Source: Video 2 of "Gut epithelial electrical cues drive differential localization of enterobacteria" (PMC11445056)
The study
The authors measure electrical currents and potentials in pieces of mouse caecum, follow where fluorescent bacteria settle on the tissue, and separately film bacteria in small chambers under an applied electric field.

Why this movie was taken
It is part of the chamber experiments, with no gut tissue present. Salmonella enterica serotype Typhimurium (smooth, virulent 14028S background), in motility buffer, is sealed in a glass-bottom microfluidic channel 0.12 mm high. The standard field was 2 V/cm. The movie appears to be a single grey-scale panel of bright bacteria, probably GFP fluorescence, though the channel is not stated for this file. Inverted microscope, 40x oil objective, one frame per second; the clock reads 00:00 to 04:00 (min:s). No scale bar is visible in the first or last frame. When the field is on or off, and its polarity, are not known from the text or these two frames.

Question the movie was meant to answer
Does an applied electric field affect how these bacteria move, in direction or speed, and if so how?

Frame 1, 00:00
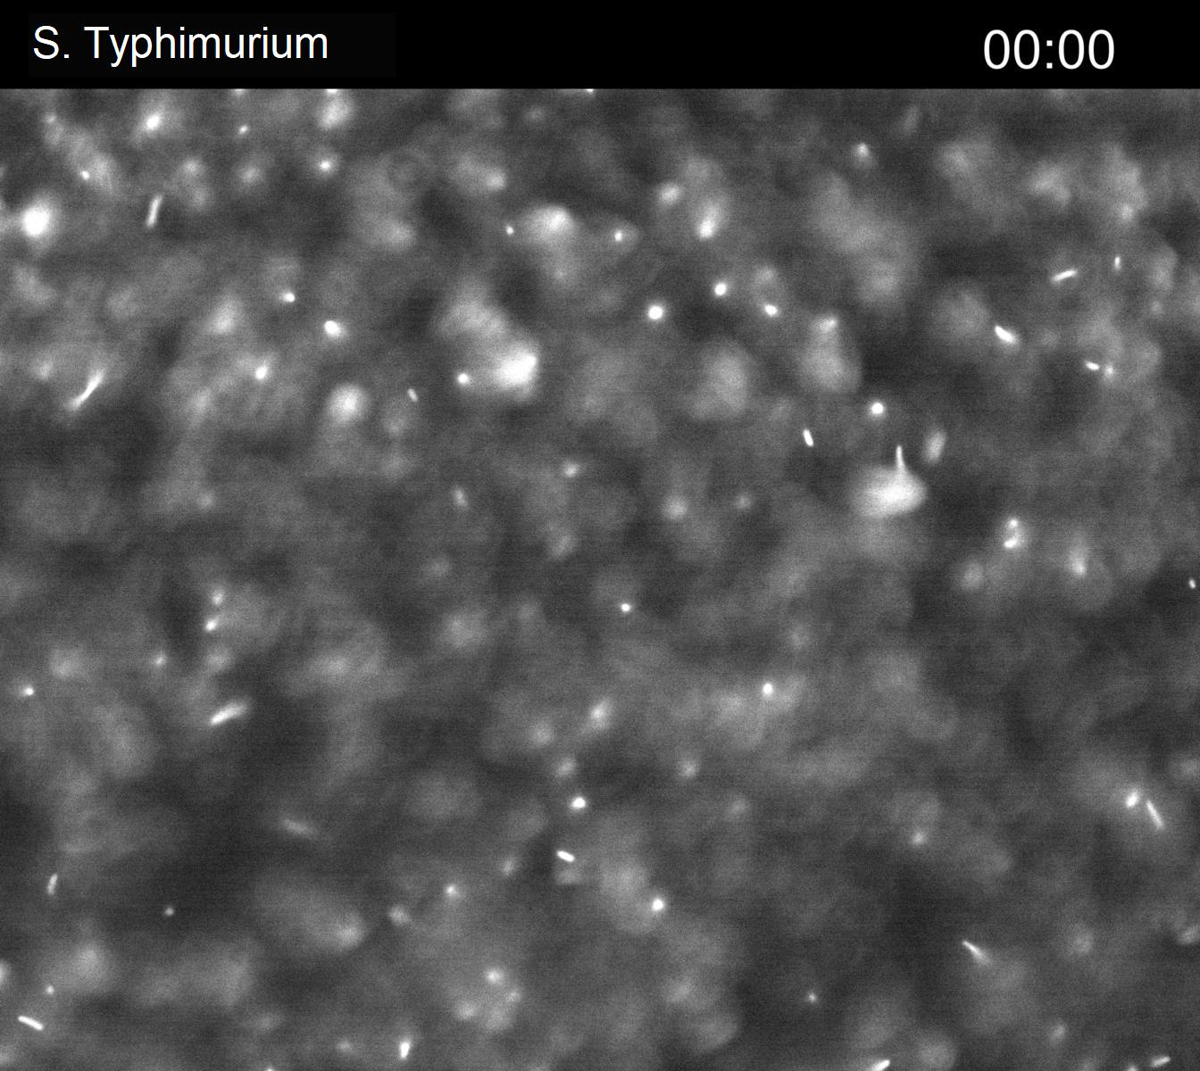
Salmonella Typhimurium swims here as a suspension of single rods, each normally about 2 µm long and driven by several flagella. In other work, proton flow through the membrane motors turns these flagella: counterclockwise rotation bundles them for a run, and a switch to clockwise loosens the bundle so the cell tumbles and reorients. Without a bias, runs spread the population in all directions.

The experiment asks whether an electric field adds a bias. At 2 V/cm, a 2 µm cell spans only about 0.4 mV, tiny beside a typical membrane potential of over 100 mV, so the field probably does little to motor power directly. It could instead pull on charged lipopolysaccharide and flagella, turning or dragging cells, or drive fluid along the charged glass; drift of non-swimming cells would help separate these from steered swimming.

At the start, the population shows no obvious shared orientation: sharp rods near the focal plane point in many directions, while compact spots are probably cells seen end-on or tilted. Broad hazy patches are probably cells or small clumps deeper in the channel. One frame cannot distinguish swimming from stuck cells, or show whether the field is on.

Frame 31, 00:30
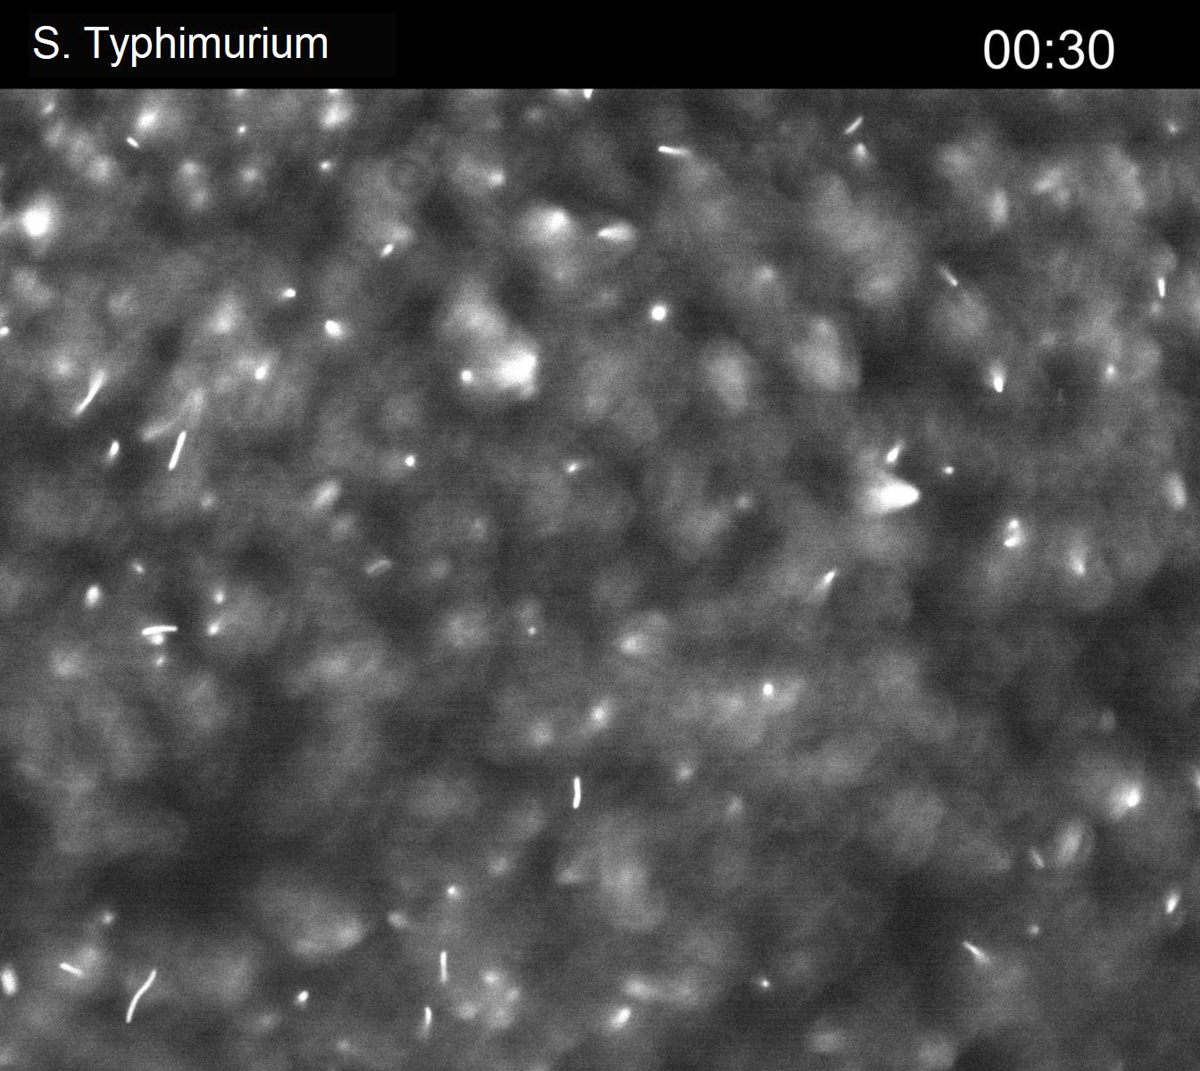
*Salmonella* is split into cells that barely travel and a minority that swim. From one second to the next, most sharp rods shift by only a fraction of a rod length, and after five seconds about half are still within one; Brownian motion, weak swimming or attachment would each allow that. Others cover roughly three to four rod lengths per second along their own long axis, which Brownian motion cannot do, so flagellar swimming is the likely cause. Some held cells, such as a close pair and a tilted rod near the edge, stay put for the full 30 s. Cells also come and go from focus, so some probably swim up or down through the channel.

The larger hazy patches barely move, so the first note needs correcting: many are probably cells or clumps stuck to a channel wall rather than freely suspended. Being anchored, they cannot reveal fluid flow.

The free rods show no net drift to either side, no shared alignment and no build-up. That fits unbiased run-and-tumble swimming by the few fast cells, though too few can be followed to exclude a modest bias among them.

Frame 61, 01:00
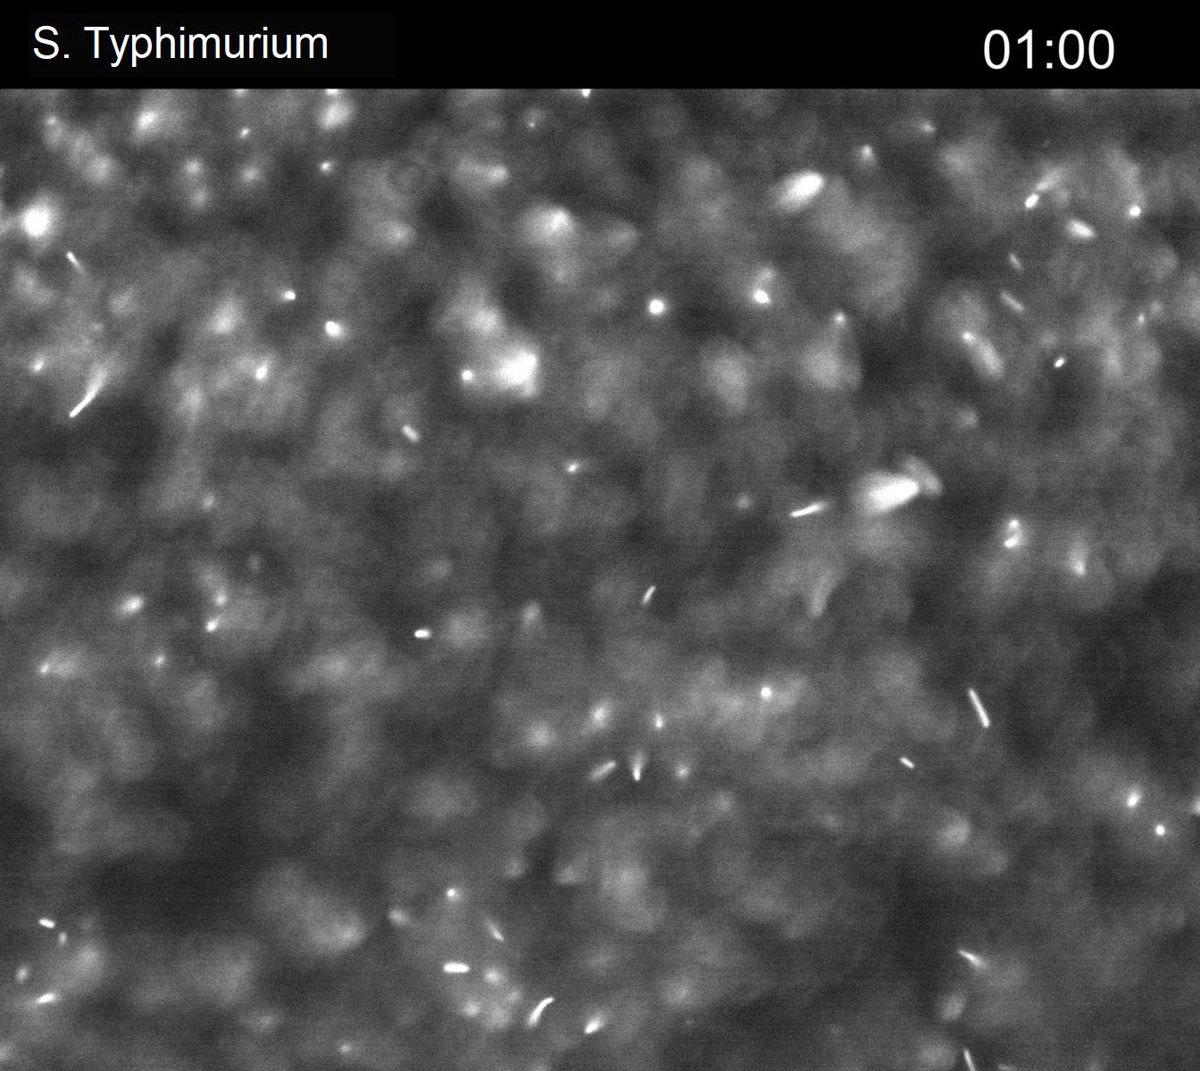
*Salmonella* still shows no common drift, so nothing yet suggests that a field has begun to act. The typical free rod jiggles by a fraction of its length each second, equally to both sides, while a few others run several rod lengths along their own axis in different directions. Rods lie at many angles and are neither clearly fewer nor gathered on one side. A small steering effect on the rare fast swimmers would remain hard to see.

The anchored group now looks partly active. At the brightest clump, a small cell or projection shows up at different places and angles along the edge, ending as a flap at one end, while the clump body stays put. One explanation is a cell held by a flagellum or one pole, whose motors still turn and swing it about; in other work, tethered cells rotate this way. Free swimmers bumping into the clump could look similar at this sampling. The close pair and a tilted rod low in the field hardly move, so attachment there is firmer, or those motors are idle.

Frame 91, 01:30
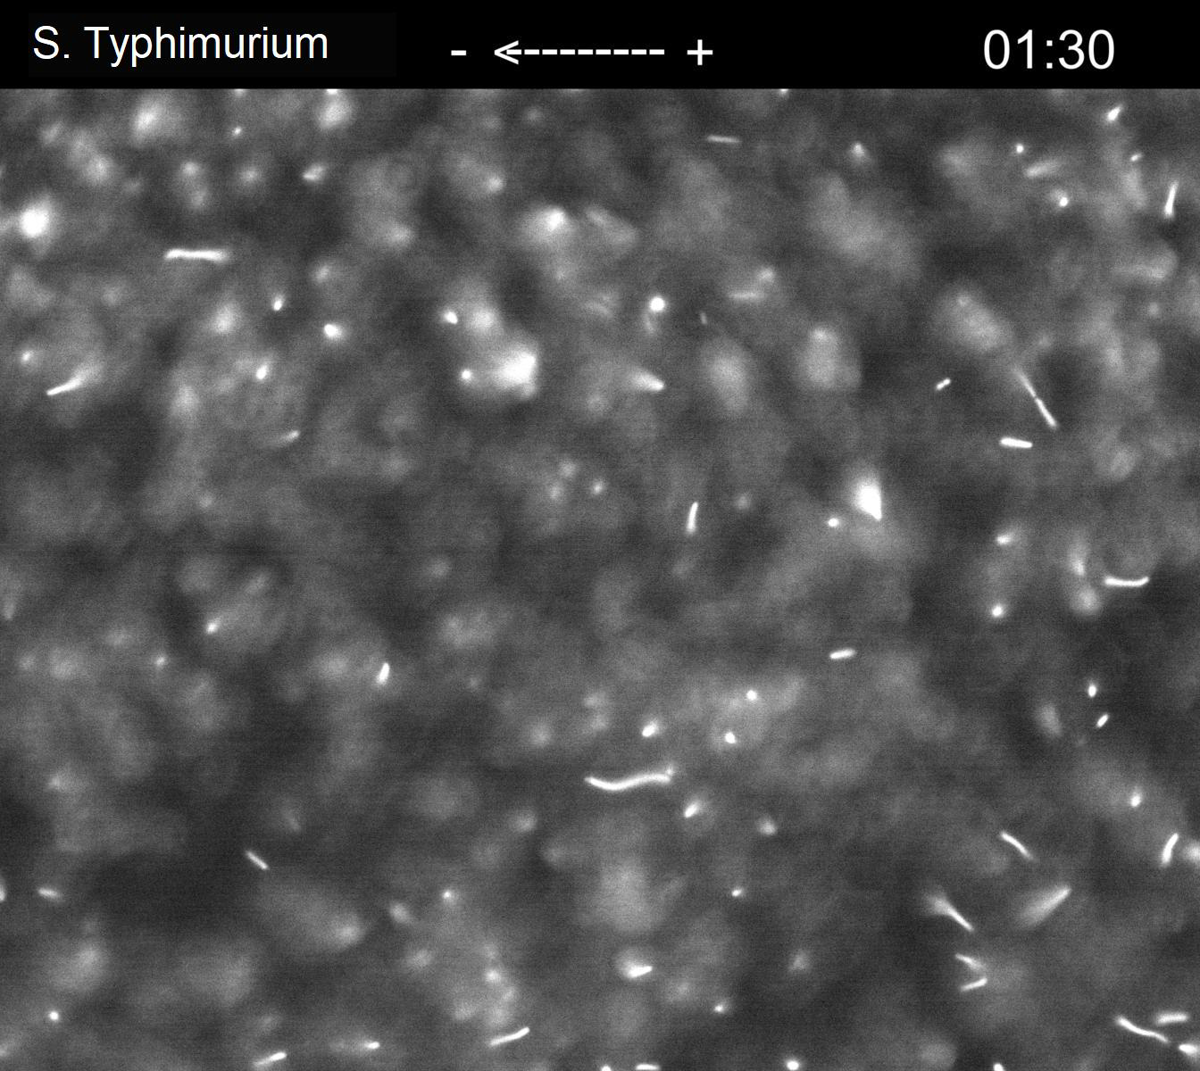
The field comes on at 01:01, running from the positive to the negative side, and *Salmonella* starts drifting toward the negative side within about a second. Free rods that had only jiggled now move together at roughly one and a half rod lengths per second, and keep that pace to 01:30, while anchored cells stay behind. So abrupt a start, shared by cells pointing in many directions, suggests a force acting on all of them at once rather than a gradual change in tumbling.

The direction is informative. A direct pull on negatively charged cells would take them to the positive side, whereas water along negatively charged glass would usually flow toward the negative side. Any drift is the sum of the two, plus swimming.

Rods still lie at many angles, some steeply across the field, but more lie near the field axis than before, a partial alignment. More sharp rods also occupy the focal plane by 01:20–01:30, especially toward the positive side, probably cells carried in from there.

The bright clump shifts slightly toward the negative side but stays anchored, as if loosely held. A long, wavy form may be an elongated cell or exposure blur.

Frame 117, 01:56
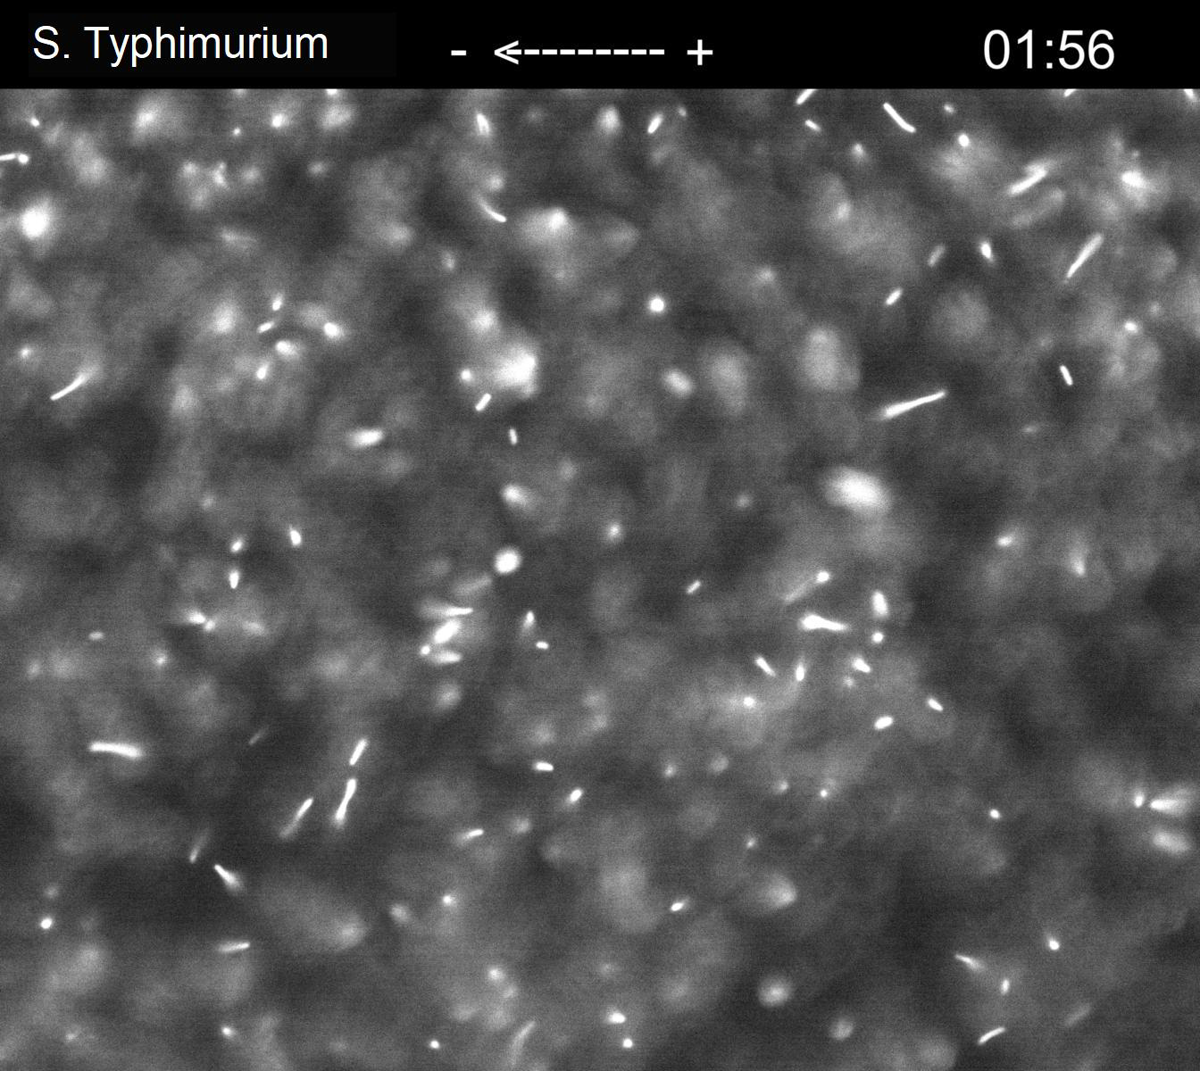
*Salmonella* is still being carried toward the negative side, as it has been since the field came on. A compact round body, probably a cell or particle that is not swimming, enters from the positive side around 01:43 and crosses more than half the field by 01:56 at nearly constant speed, about one and a half rod lengths per second. A loose group of rods keeps pace, although its members point in many directions. Anchored cells stay put, ruling out stage movement.

Rods are partly aligned: about half of the sharp ones lie within 30° of the field axis, against a third expected by chance. Yet drift hardly depends on a rod's angle, so turning does not explain it. Positive ions beside negatively charged glass would drag water this way. Hazy, out-of-focus cells move the same way at a similar pace, so no return flow shows at visible depths. Water flow alone is unlikely to be the whole story, because in companion films *E. coli* K-12 goes the opposite way, even mixed with *Salmonella*; surface charge or flagella probably matter too.

The wavy form of 01:30 probably moved the same way and left by about 01:43, favouring an elongated cell over exposure blur.

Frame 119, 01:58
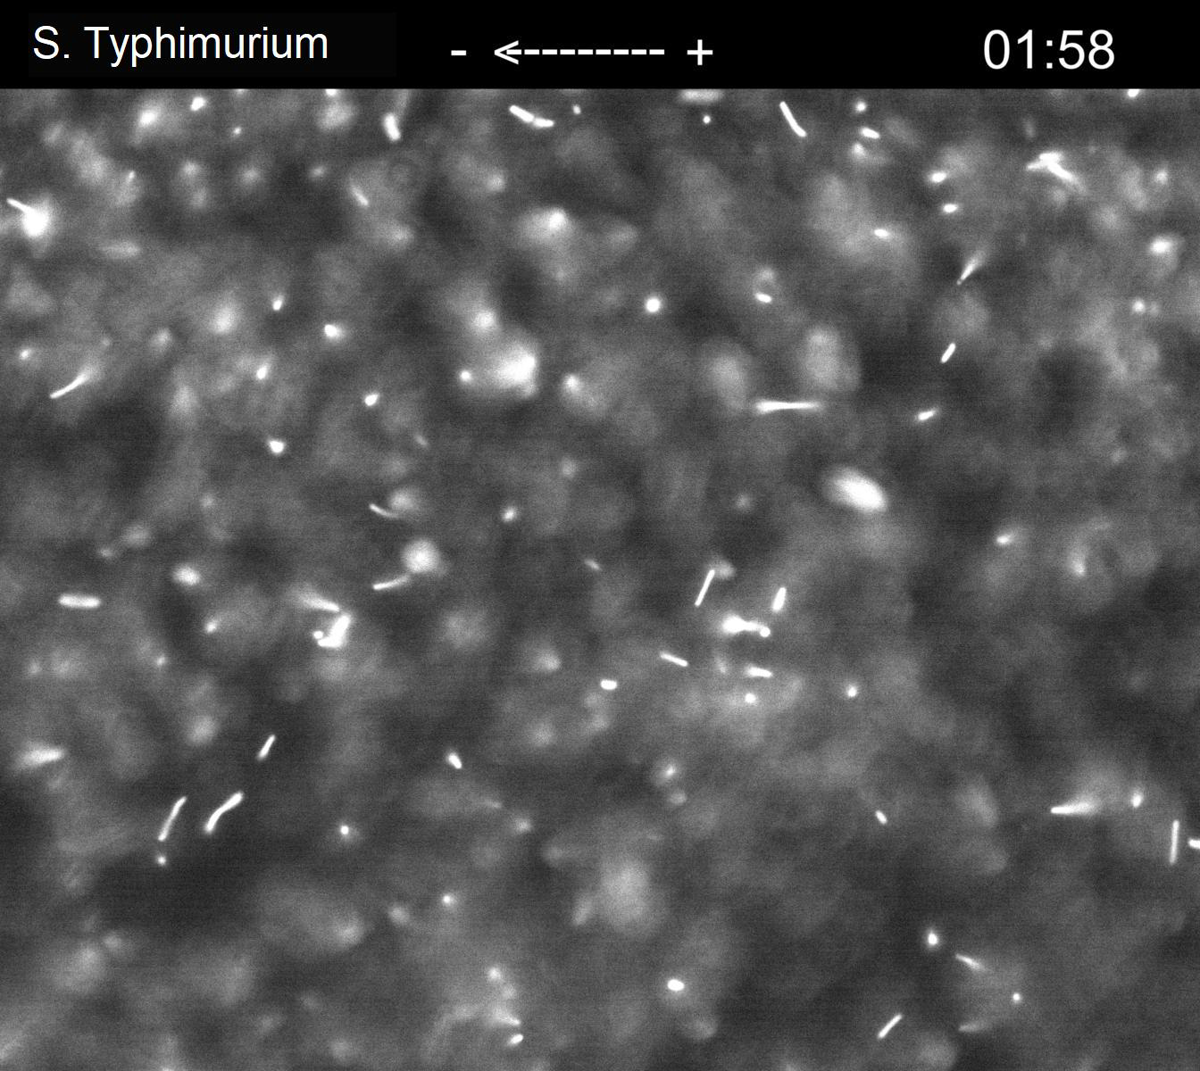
Many *Salmonella* cells are being carried sideways toward the negative side, which swimming cannot readily explain because flagella mainly push a rod along its long axis. Three rods in the lower part of the field lie steeply across the arrow, yet each shifts steadily that way, roughly keeping its tilt and spacing. The round body moves in the same direction, rather more than one rod length per second, growing hazier as it probably leaves the focal plane. Nearby anchored cells do not move.

The speeds are not identical, which refines the earlier "keeps pace": two of the three rods outrun the round body by roughly 40%, as does a long rod that turns from oblique to nearly parallel with the field. These cells may be adding some swimming, sit at depths where flow is faster, or feel a different electrical pull because their surfaces differ. The long rod's turn fits the population's partial alignment with the field, but its steep neighbours drift just as well without turning. Being carried by the field, through moving water, charge or both, is therefore better supported than steered swimming.

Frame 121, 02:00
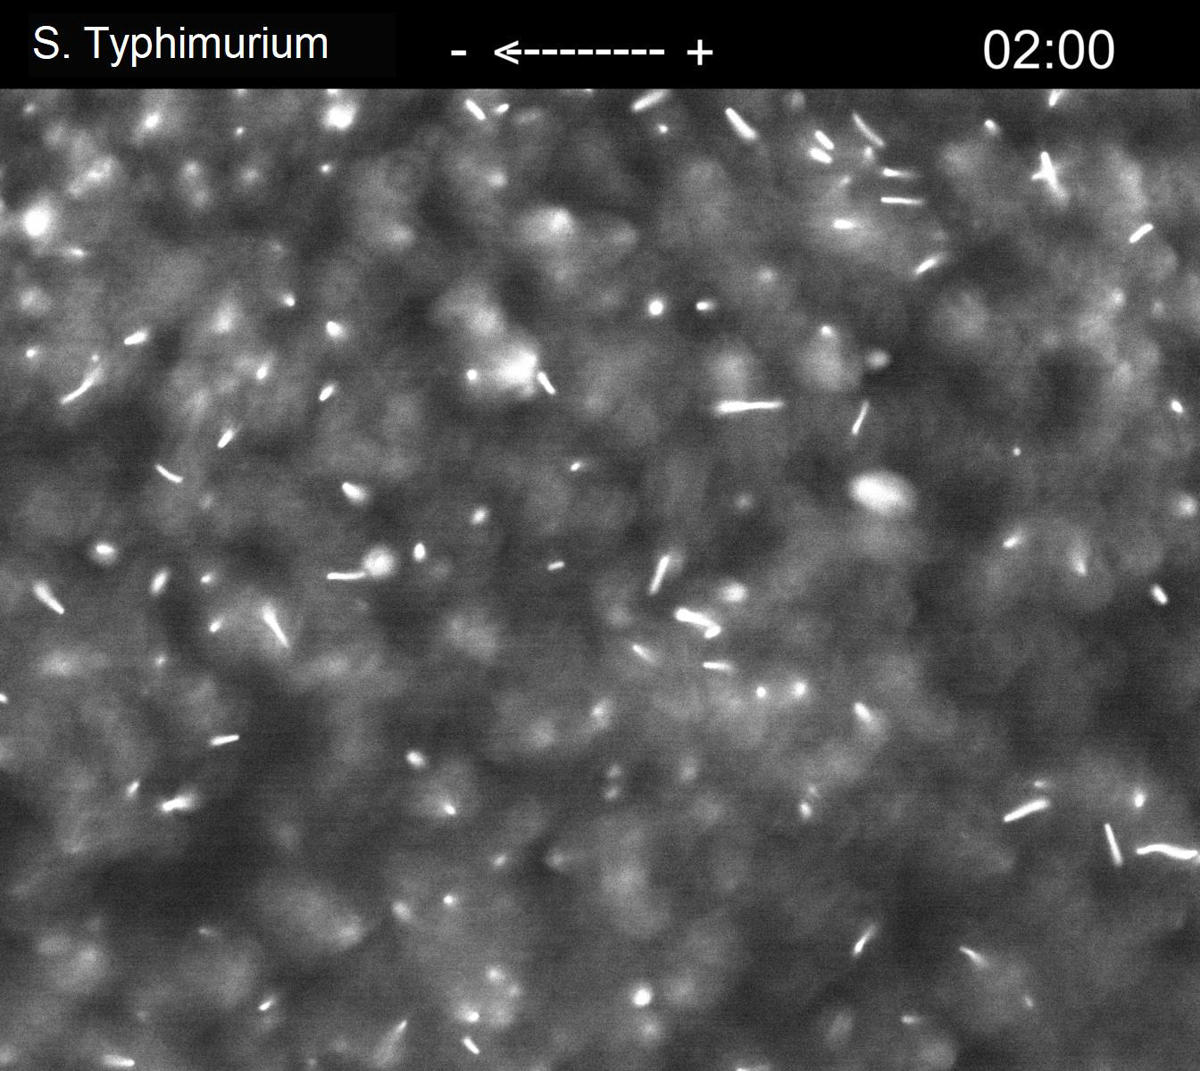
The drift carrying *Salmonella* toward the negative side stops almost abruptly, which suggests that the force behind it was switched off or began to reverse, although the arrow is unchanged. Up to 01:59 the round body, the tilted rods and a long rod near mid-field all still shift that way together; by 02:00 they have nearly halted, and a few have slipped slightly back. Cells of different sizes and headings stop at once, so a shared external drive is likelier than a swimming decision.

Some held bodies move toward the positive side as the drift ends, most clearly a large oval clump. They may be loosely tethered and recoiling once the flow no longer pulls on them. Water in so thin a channel has little inertia, so electro-osmotic flow would stop this fast, but so would direct electrical pull on the cells.

Swimming seems to continue: other rods change place, and one steep drifting rod has probably turned nearly parallel to the field. One second cannot separate a pause from a reversal.

